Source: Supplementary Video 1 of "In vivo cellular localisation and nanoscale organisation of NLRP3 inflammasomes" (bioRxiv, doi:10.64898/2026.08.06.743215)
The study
The authors made knock-in mice in which the endogenous inflammasome sensor NLRP3 carries a C-terminal red fluorescent tag, mScarlet-I, and use them to study NLRP3 at natural levels in primary cells and in living animals.

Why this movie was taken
It is the intravital part, filmed by confocal microscopy through a cranial window over the brain of wild-type and NLRP3-mScarlet-I littermates, 6 h after intraperitoneal LPS (10 mg/kg), a systemic inflammatory stimulus. Wild-type mice lack the tag and serve as the control. The file is a compilation with text cards and lettered sections. In section a, red is the 561 nm mScarlet-I channel and cyan is the 488 nm autofluorescence channel; non-specific autofluorescence appears in both, so white. In section c (wild-type left, NLRP3-mScarlet-I right), cyan is instead intravenous anti-CD45-FITC, a pan-immune-cell label, so autofluorescence can appear red. Dotted white lines outline the vasculature. Scale bar 50 µm in section a; not confirmed for the others. The content of section b and the frame interval are not known here.

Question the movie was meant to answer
Where in the imaged brain is tagged NLRP3 detected after LPS, what kind of cells carry it, and how do they behave over time?

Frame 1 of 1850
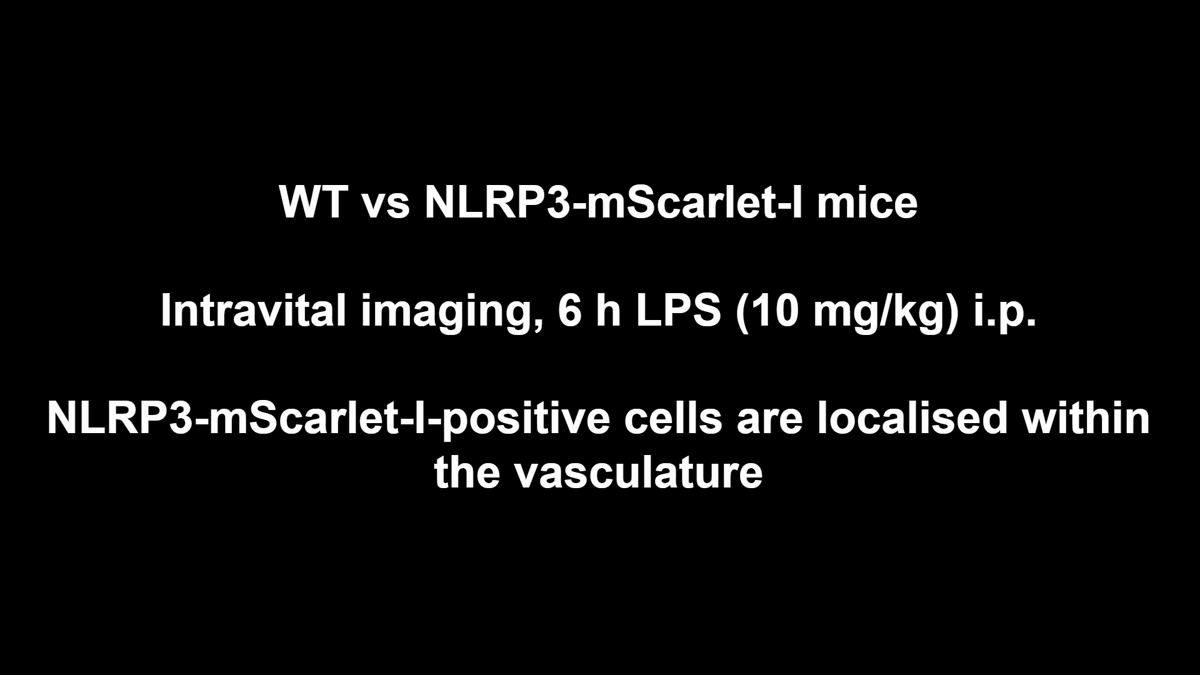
NLRP3 is a cytosolic danger sensor of innate immune cells, especially monocytes, macrophages and neutrophils. Work in other systems shows that it acts in two steps: LPS sensed through TLR4 drives NF-κB signalling that raises NLRP3 and pro-IL-1β, and a second signal, often potassium efflux, makes NLRP3 assemble with ASC and caspase-1, leading to IL-1β release and pyroptosis. NLRP3-mScarlet-I therefore reports where the sensor protein is; its brightness alone does not show that an inflammasome has formed.

The setting is the living brain surface, where blood vessels with a tight endothelial barrier separate circulating leukocytes from the parenchyma and its microglia. Systemic LPS activates endothelium elsewhere, so that leukocytes roll, adhere and crawl along vessel walls. The experiment can thus ask whether detectable NLRP3 sits in blood-borne cells, endothelium or resident brain cells, with untagged wild-type littermates revealing what is merely autofluorescence.

No tissue is visible yet. The opening card places the mice 6 h after 10 mg/kg intraperitoneal LPS, when priming is probably well under way, and states that positive cells lie within the vasculature. That is the authors' conclusion, still to be tested against the footage.

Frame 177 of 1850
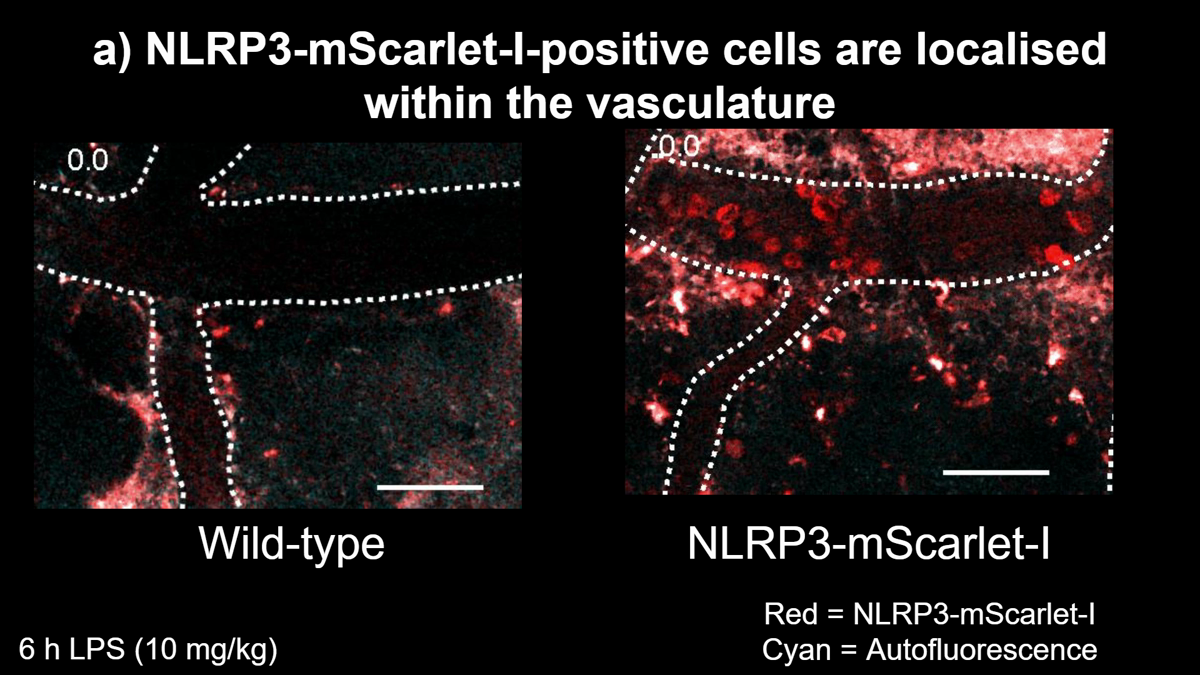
In the tagged mouse, a pial vessel holds many NLRP3-rich cells 6 h after LPS, while the outlined wild-type lumen is nearly empty, so their signal is unlikely to be autofluorescence. These cells carry mScarlet-I without matching 488 nm signal. They are rounded and about 10 µm across, which fits myeloid leukocytes, probably neutrophils or monocytes, though no lineage marker is shown here. Several have a dimmer centre, suggesting cytosolic NLRP3 excluded from the nucleus. No single dominant speck stands out, which fits primed cells, but small assemblies could be missed at this resolution.

Their crisp outlines suggest cells that are arrested or slow, since free-flowing cells would smear during scanning. LPS-activated endothelium probably captures them, but this first time point cannot show movement.

Outside the vessels, much signal appears in both channels and is non-specific. Some mScarlet-dominant spots also lie there, but wild-type tissue has a few too, so strictly intravascular NLRP3 is not yet established.

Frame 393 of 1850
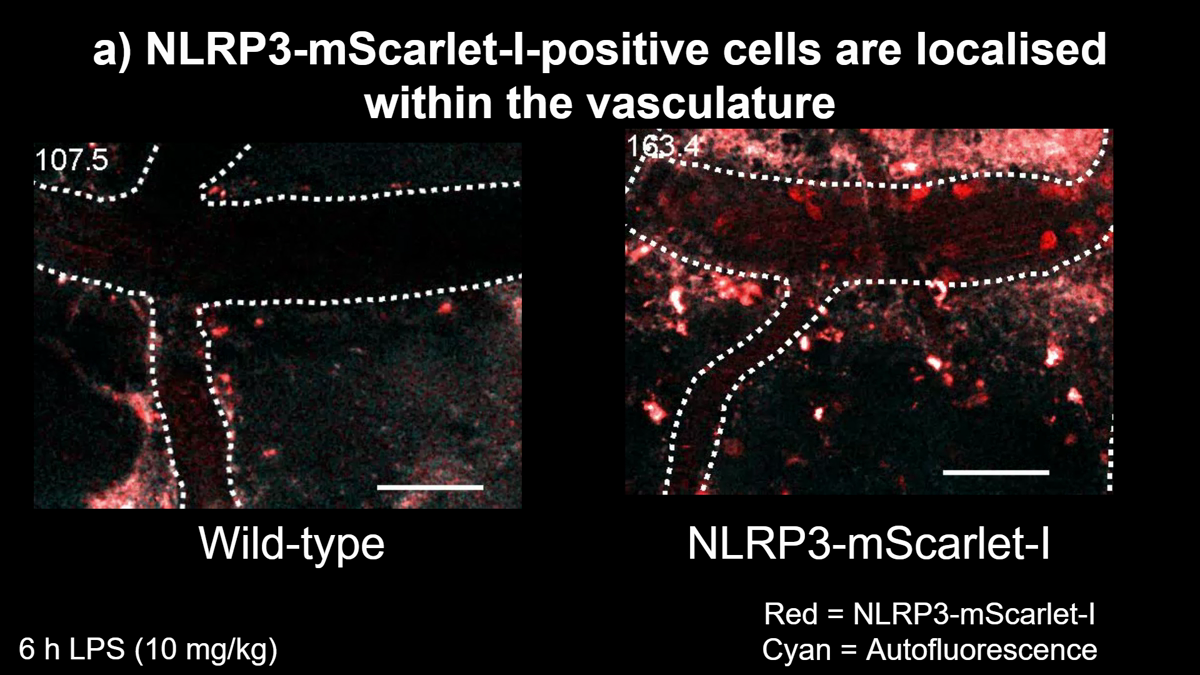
The NLRP3-rich leukocytes prove to be a mixed, mobile population inside the vessel. A pair by the upper wall holds its place and another near the lower wall shifts only several micrometres, as expected of adherent or slowly crawling cells. Other cells slide along the walls, mostly toward the same end of the vessel: near the branch mouth some can be followed for tens of micrometres between about 38 and 65 on the clock (units unmarked). Many more appear or vanish between observations, including one briefly in the side branch, and faint streaks along the vessel are probably cells carried too fast to be resolved. This revises my earlier reading: only some cells are firmly arrested, while many probably roll or attach briefly to LPS-activated endothelium, in which selectins and then integrins typically govern capture.

The luminal group has thinned to roughly half by 163.4, through release downstream or a change of focal plane. I see no cell crossing the wall. Extravascular spots stay fixed, consistent with resident cells or autofluorescent material. The wild-type lumen still lacks comparable cells, supporting tagged NLRP3 in blood-borne leukocytes; its faint luminal haze means diffuse signal cannot be credited to NLRP3.

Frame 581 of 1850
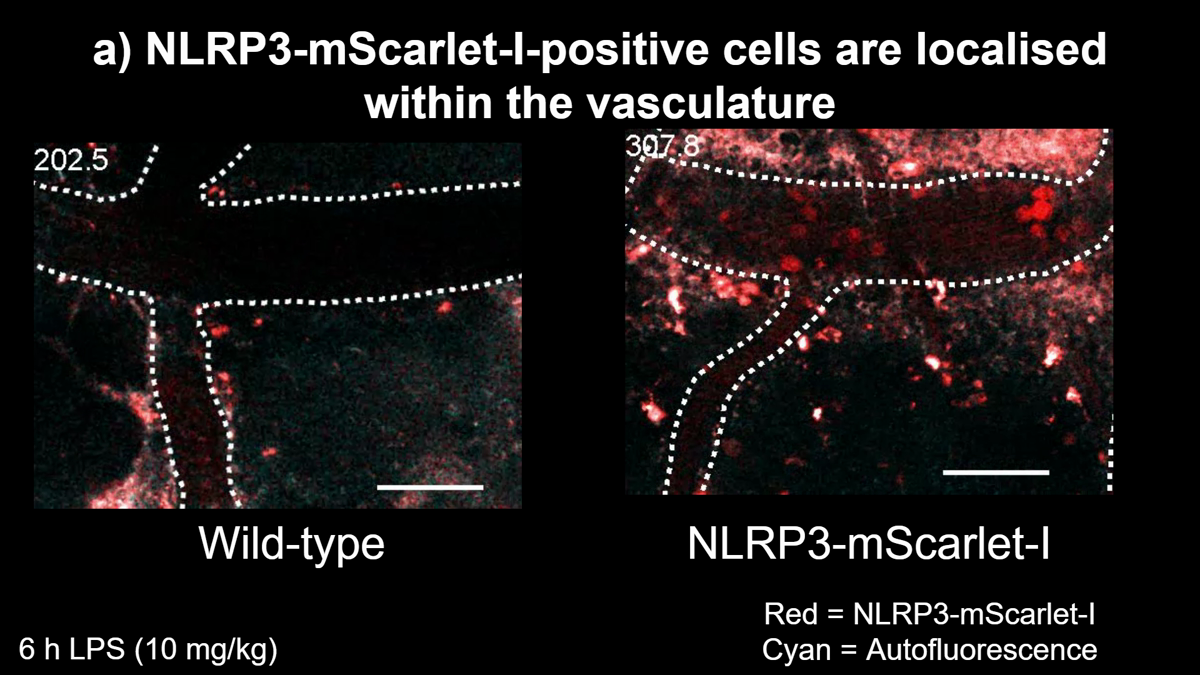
NLRP3-rich leukocytes keep passing through this vessel, and some now visibly travel along its wall. One bright cell slides about 70 µm along the lower wall between roughly 212.8 and 235.6, in the direction most others move, and stops beside another bright cell near the side-branch mouth; both are gone by 243.2. If the clock counts seconds, that is about 3 µm/s, far slower than free flow but faster than typical crawling (about 10 µm/min for neutrophils in muscle venules, PMC4007766), so it fits rolling on selectins. The crowding ebbs again to a few cells near 281, then recovers, so the earlier thinning was a lull in traffic. Tissue spots stay sharp throughout, which argues against a focus shift.

Dwell times differ widely. One cell near the upper wall, present from about 228, moves only a few micrometres by 307.8 and hardly dims, as expected of firm integrin-mediated arrest. The cluster beside it at 307.8 has only just arrived from upstream; its overlapping outlines may be one or two moving cells recorded more than once during a scan, so I would not infer that the arrested cell captures followers.

Single cells also appear intermittently in the side branch. None visibly crosses the wall, and no cell shows an obvious speck or bursts. The wild-type lumen stays without such cells.

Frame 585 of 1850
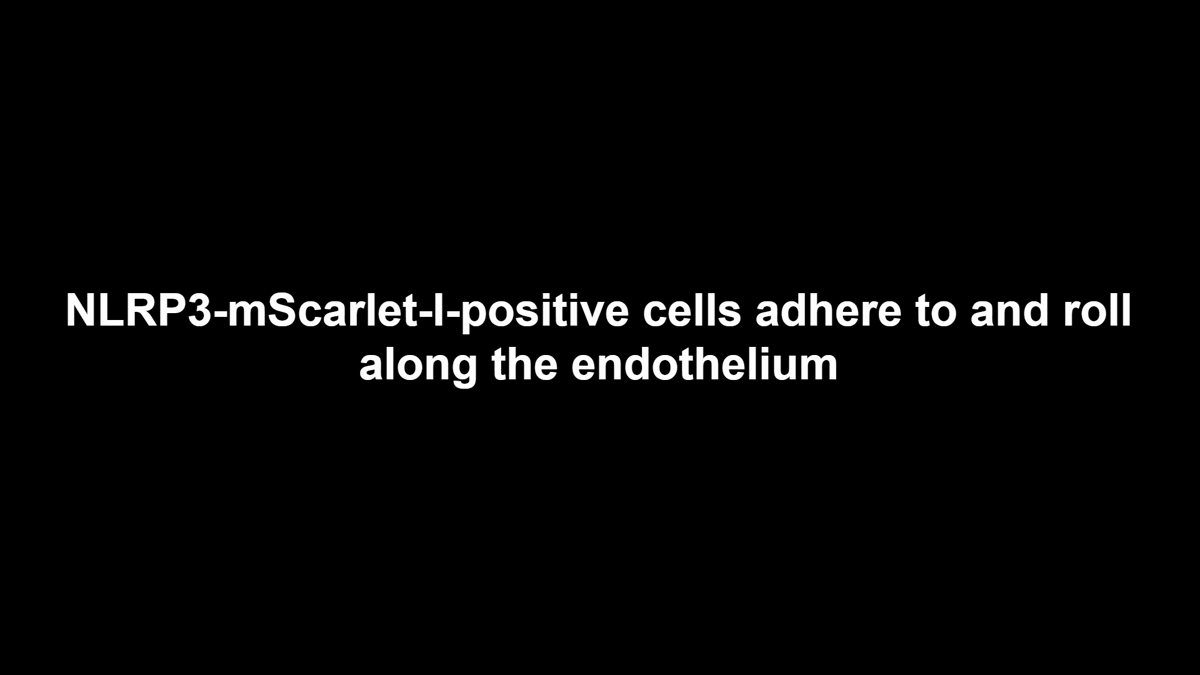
No new tissue is visible here, so the leukocytes' state is unchanged from the last view, when NLRP3-rich cells again occupied the vessel and one held its place near the upper wall. The card introduces the authors' next claim, that these cells adhere to and roll along endothelium. Section a already gave one cell sliding along the lower wall and another that stayed put, though many others appeared or vanished between observations.

In other inflamed vessels, rolling depends on short-lived selectin bonds that form at a cell's leading edge and break at its rear under flow. Chemokine signals then switch on leukocyte integrins, which bind endothelial ICAM-1 or VCAM-1 and arrest the cell. Rolling should therefore appear as one cell moving along the wall, in the direction of flow but well below blood speed; in malaria-inflamed mouse brain venules, monocytes rolled at about 5–23 µm/s (PMC4102563). Adhesion should appear as a cell holding its place while others pass. Neither behaviour would show that NLRP3 drives capture or has assembled an inflammasome.

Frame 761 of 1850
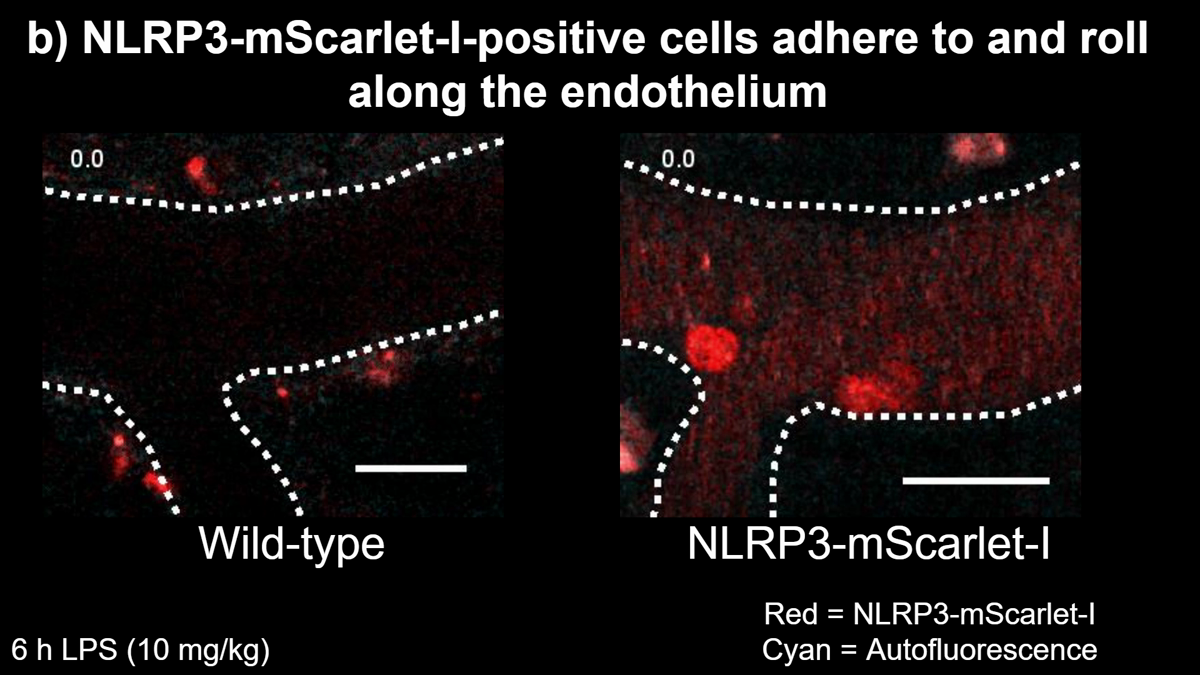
Two NLRP3-rich leukocytes occupy a branching vessel in the tagged mouse, both near places where LPS-activated endothelium could hold them. One is round and lies close to the corner of the branch mouth; the other is more elongated along the lower wall just past the opposite corner, with a dimmer patch beside it, either a second cell or the same cell recorded again as it moved. The elongated shape could therefore reflect motion during the scan as well as spreading after integrin-mediated arrest. Disturbed flow at the branch may favour capture, but at clock 0.0 neither rolling nor adhesion can be judged.

NLRP3 fills the round cell fairly evenly with no dominant speck, again fitting dispersed sensor. The walls show no continuous mScarlet-I lining, so endothelial NLRP3, if present, is below detection here. The luminal haze exceeds that in wild-type, probably from fast or out-of-focus labelled cells, although display settings could contribute. The wild-type lumen holds no comparable cells, while spots outside its vessel again show that extravascular signal alone is not NLRP3.

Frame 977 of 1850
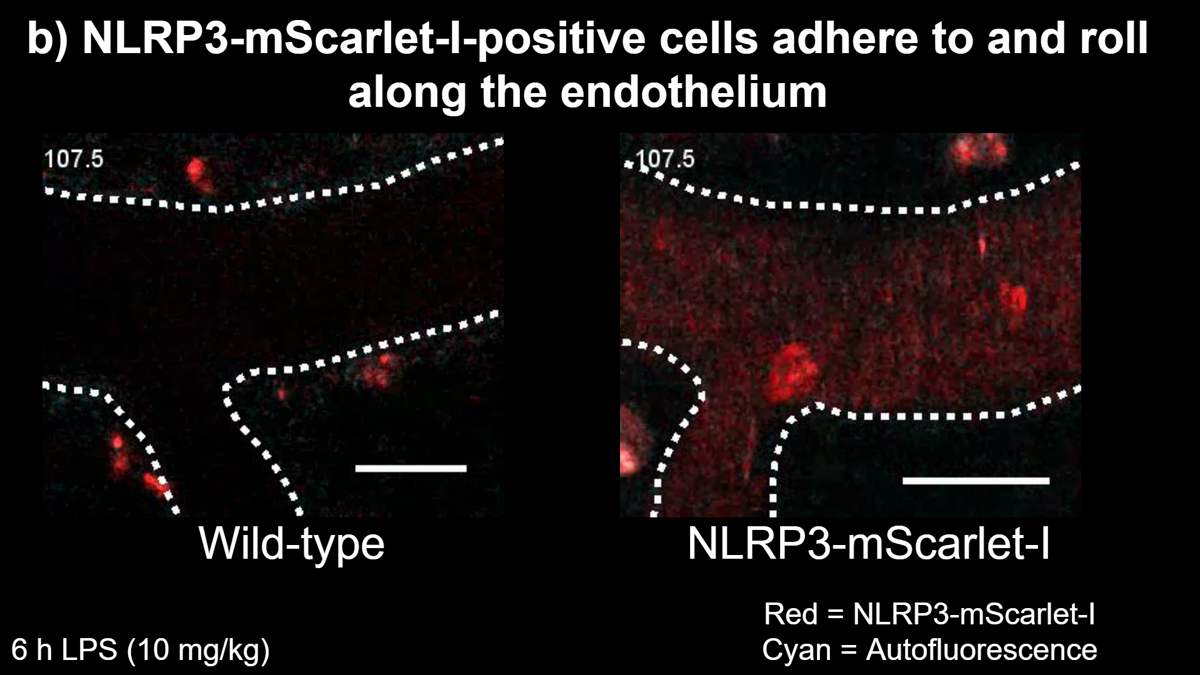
NLRP3-rich leukocytes now show both slow travel and holding at the vessel wall. The lower-wall cell moves more than one cell diameter away from the branch by 17.5, travels a shorter distance by 35.0, then barely shifts. It looks round once it slows, so its stretched outline at 0.0 was probably movement rather than spreading. This deceleration fits selectin-mediated rolling giving way to firmer integrin adhesion. The cell at the branch corner drifts less than its own diameter while fading, and is barely detectable by 77.5. A much brighter cell, probably a new arrival, then appears beside that same corner at 80.0, crosses the branch mouth in mid-lumen view at 85.0, and stops at the opposite corner by about 87.5, where it stays to 107.5.

All three dim as they dwell. The two corner cells lose more than a third to nearly all of their signal while staying in place and keeping their apparent size, and the blood haze, constantly renewed by flow, does not fade; bleaching is therefore more likely than loss of focus, and this need not mean NLRP3 loss or pyroptosis. The round corner cell later showed dark interior patches, correcting my "fairly even" description; they may be an unlabelled nucleus. No dominant speck or wall crossing appears, and wild-type still has no comparable luminal cells.

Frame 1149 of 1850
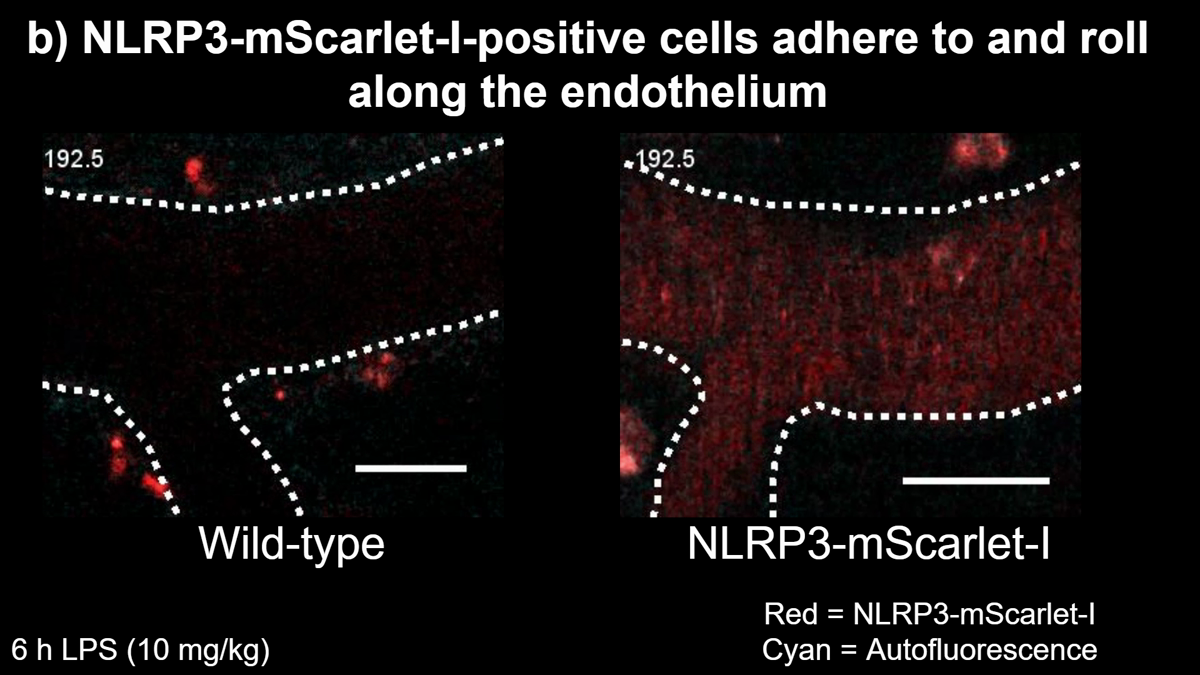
Two NLRP3-rich leukocytes move along the lower side of the vessel in turn, again showing slow, wall-associated travel. The bright cell at the branch corner barely moves to 120.0, then passes the corner and by 180.0 has advanced roughly two cell diameters from its holding place. A second cell, in the branch mouth by 150.0, shifts about one diameter the same way by 165.0, then slows. Rolling need not proceed to firm arrest: the first cell held, then resumed moving, as expected if weak bonds yield to flow. Its late progress is slow enough that active crawling could contribute.

Both cells dim, and by 192.5 the first is lost and the second barely visible. The first had already lost more than half of its signal while still held, without shrinking, so bleaching probably explains most of the fading; slipping out of focus round the curved wall may add to it. Dark interior patches at 120.0 could be a lobed nucleus. No lasting speck or wall crossing appears. A pale object slides along the upper wall from about 187.5 to 192.5, so it is probably a passing cell rather than a fixed deposit, but it is bright in both channels and I would not count it as NLRP3.

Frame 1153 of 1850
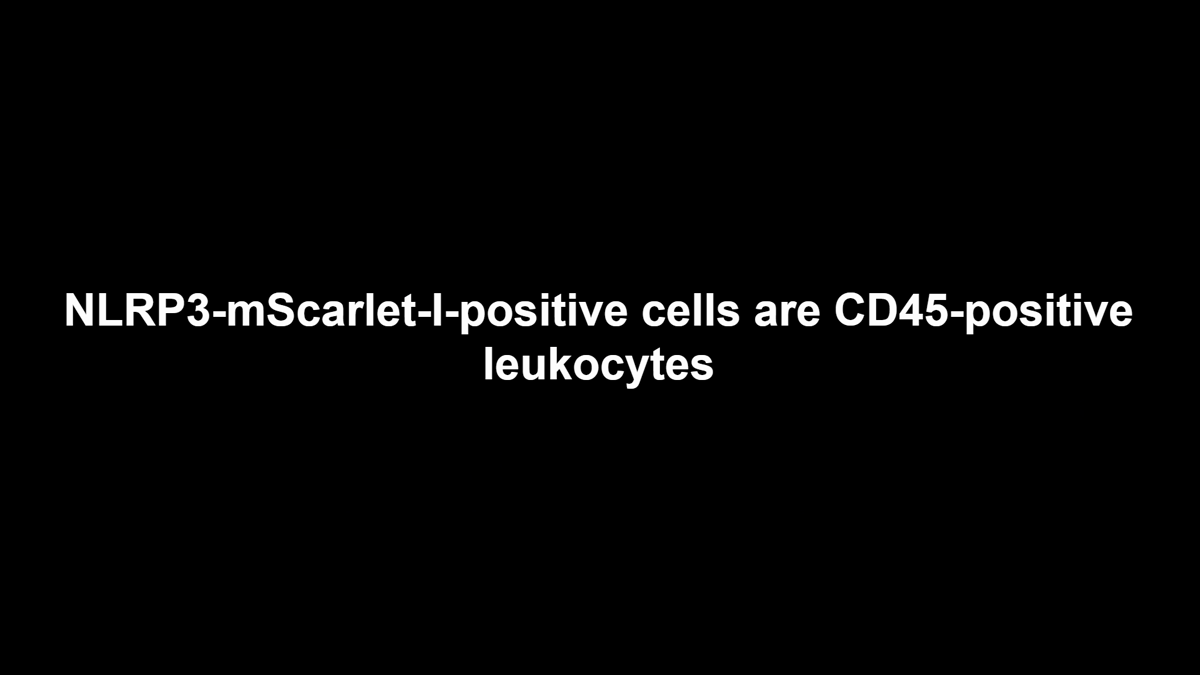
No tissue is shown here, so nothing new can be said about the NLRP3-rich cells, last seen fading along the vessel wall. The card states the authors' next claim, that these cells are CD45-positive. I have been calling them leukocytes from their size, shape and behaviour alone, so this is the first direct test of that identity.

CD45 is a tyrosine phosphatase on the surface of essentially all leukocytes, but not on endothelium or mature red cells. Antibody given intravenously should mainly reach blood-exposed cells, leaving microglia, which carry little CD45, largely unstained behind the blood–brain barrier. A leukocyte should therefore show a CD45 rim around cytosolic NLRP3, with both signals moving together. CD45-positive cells without NLRP3 could be lymphocytes, which generally express little of it.

CD45 cannot separate neutrophils from monocytes. With FITC now in the 488 nm channel, wild-type tissue becomes the main guard against mistaking autofluorescence for NLRP3.

